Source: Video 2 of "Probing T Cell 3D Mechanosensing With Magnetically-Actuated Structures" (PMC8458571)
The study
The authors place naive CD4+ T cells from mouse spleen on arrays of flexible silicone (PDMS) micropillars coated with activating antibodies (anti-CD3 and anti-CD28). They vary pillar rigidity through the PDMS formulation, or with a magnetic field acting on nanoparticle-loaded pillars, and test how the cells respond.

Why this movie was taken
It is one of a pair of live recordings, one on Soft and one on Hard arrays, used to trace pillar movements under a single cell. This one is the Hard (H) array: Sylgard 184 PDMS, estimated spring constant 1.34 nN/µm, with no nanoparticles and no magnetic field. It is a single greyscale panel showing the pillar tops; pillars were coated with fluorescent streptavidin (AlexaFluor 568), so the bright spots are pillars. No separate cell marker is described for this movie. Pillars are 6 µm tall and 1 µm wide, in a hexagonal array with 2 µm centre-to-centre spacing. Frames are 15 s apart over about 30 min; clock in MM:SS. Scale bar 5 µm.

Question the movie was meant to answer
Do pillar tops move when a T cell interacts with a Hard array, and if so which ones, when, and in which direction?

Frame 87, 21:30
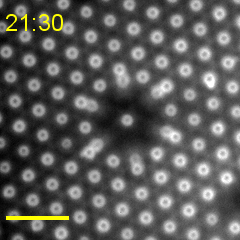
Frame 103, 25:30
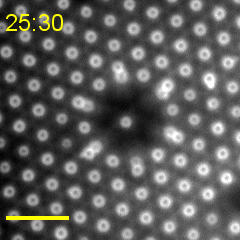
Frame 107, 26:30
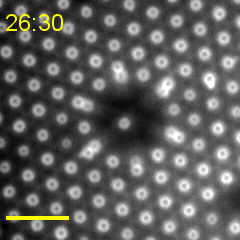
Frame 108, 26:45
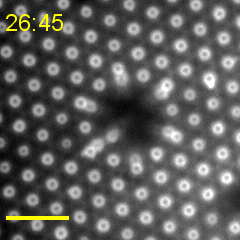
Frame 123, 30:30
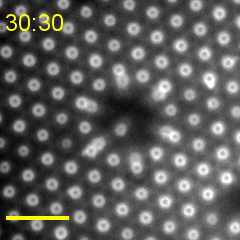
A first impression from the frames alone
The surrounded pillar jumps about 1.4 µm in one frame while the whole ring partly recoils. Seen: between 26:30 and 26:45 the enveloped pillar goes from about 0.5 to 1.9 µm off rest. It stops close to the site vacated by the lower-left ring post. In the same interval all six ring posts spring back about 0.15-0.25 µm, and distant posts do not move. Nothing else in the movie is this fast and this large. Inference: the cell may pass a mechanical instability in which balanced pushing around an internal post becomes unstable. One cell lobe would thin, slip off or retract, and the post would be driven to the cell edge. A nucleus or cell body draped over the post and slipping past it is another possibility. A pure contraction would not obviously move the central post along its earlier lean, and a pure further push would not let the whole ring recoil. The background does not mention such an event.

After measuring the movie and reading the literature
A post surrounded by a T cell suddenly snaps
In the one cell filmed, a flexible post caught inside a T cell leaned over slowly for about three minutes, then jumped about 1.4 µm towards the cell's edge between two frames 15 seconds apart, while all six outward-bent posts around the cell sprang partly back; the cause was not seen.

What cannot be tested comes first. This is one jump of one post in one cell. The cell is unlabelled, only the tip plane is imaged, and no other Hard movie is available. The cause is therefore open.

The event itself is solid. The T cell surrounds one post and holds six neighbours splayed outward. From frame 70 to 107 the mean splay grows from about 0.96 to 1.49 µm and the next shell is pushed too. Between frames 107 and 108 the enclosed post moves from about 0.5 to 1.7-2.0 µm off rest: 1.49 µm by centroid, 1.44 by template, 1.23 by a two-ring fit. In that frame 6 of 6 ring posts step inward by 0.16-0.27 µm and 6 of 6 outer partners by 0.13-0.19 µm, while distant posts move about 0.003 µm. The next largest coordinated recoil in the movie is about a third as big. Focus and the number of posts do not change.

Three details add to the first reader's account. First, the jump has a run-up of about 3 min, curved and in one direction, that begins only after the ring has been pushed to about 1.35 µm. Second, the recoil includes the second shell. Third, the post then returns to 1.05 µm, so it did not break.

A loss of balance between opposed pushes is my leading reading, at about 45%. The fixed direction, the late curved lean and the abrupt end fit it. Several measurements do not help it or go against it. No loss of cell cover is visible before the jump. Brightening beside the jump path afterwards may be the post's own halo. Stored tip energy is enough by one fit and only just equal by another. Tip forces do not balance, especially afterwards. A 0.5 µm lean at frame 23 came back without a jump, though the cell had not yet wrapped the post. A nucleus or cell body slipping or sinking, about 30%, explains the global recoil as well, and an active retraction within 15 s is not excluded.

The source paper already says lone embedded pillars are frequent and 'often manipulated at later timepoints'. What remains new is the kinetics: run-up, one-frame jump and simultaneous ring recoil. Its Fig. 2B trace for this movie peaks near 0.44 µm without such a jump, although the movie shows 1.4-2 µm. Fig. 1 is calibration only. Other opened papers report outward pushing by confined cells, but no snapping enclosed post in the passages read.

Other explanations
1. Nucleus or cell body slipping past the post or sinking deeper, about 30%. FOR: every side of the ring and the next shell relax together, recoil continues for about 1 min (27.9 to 25.5 µm²), tip forces do not balance, and Hard-array cells reach pillar bases. AGAINST: no nuclear or depth channel; the lean direction is not explained.
2. Active contraction or retraction of a lobe that causes the jump, about 20%. FOR: global recoil in one frame. AGAINST: no loss of cover seen before frame 108, but 15 s frames could hide it.
3. Tether pulling the post outward, about 4%. AGAINST: 6 of 6 ring posts recoil inward. Not excluded without a membrane label.
4. Broken or unseated post, under 1%. AGAINST: it returns along the same line to 1.05 µm.
5. Imaging artefact or swapped post identity, under 1%. AGAINST: checks.

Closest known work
PMC8458571 (source, read in full; nearest): enclosed lone pillars are frequent and often manipulated late. New here: only the kinetics, that is a one-frame jump with a run-up and a simultaneous recoil of the ring and next shell.
PMC12307229 (opened by keyword): dendritic-cell central actin pushes outward; agarose relaxes as the nucleus leaves; lobe retraction in pillar mazes goes with more central actin. No enclosed-post jump in passages read.
PMC12889812 (opened by keyword): neutrophils push cells apart with central actin; slow relaxation after passage. No pillars or jump in passages read.
PMC4696517 (opened by keyword): rounding mitotic cells deflect surrounding pillars and may escape. No enclosed post in passages read.
PMC9184626 (opened by keyword): T cells on similar pillars every 15 s; mean force only in passages read.
Ten searches only, and the earlier pillar papers cited by the source were not all reachable.

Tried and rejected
Rejected: drift, focus, spliced frames, swapped identity; repeat in Movie S1 (refocus).
Withdrawn from my first draft: that ring energy clearly suffices for the jump (method-dependent); that a narrowing gap independently shows the lobe yielding; that the dark area leaving the lower left shows a lobe lost (partly the post itself); a fixed relaxation time (about 100 s by two-ring fit, 172 s by centroid). The wobble of the two-ring trace after the jump is fit noise: the centroid trace is smooth.
Not found: brightening at the lower left before the jump; closed force balance at tip level.

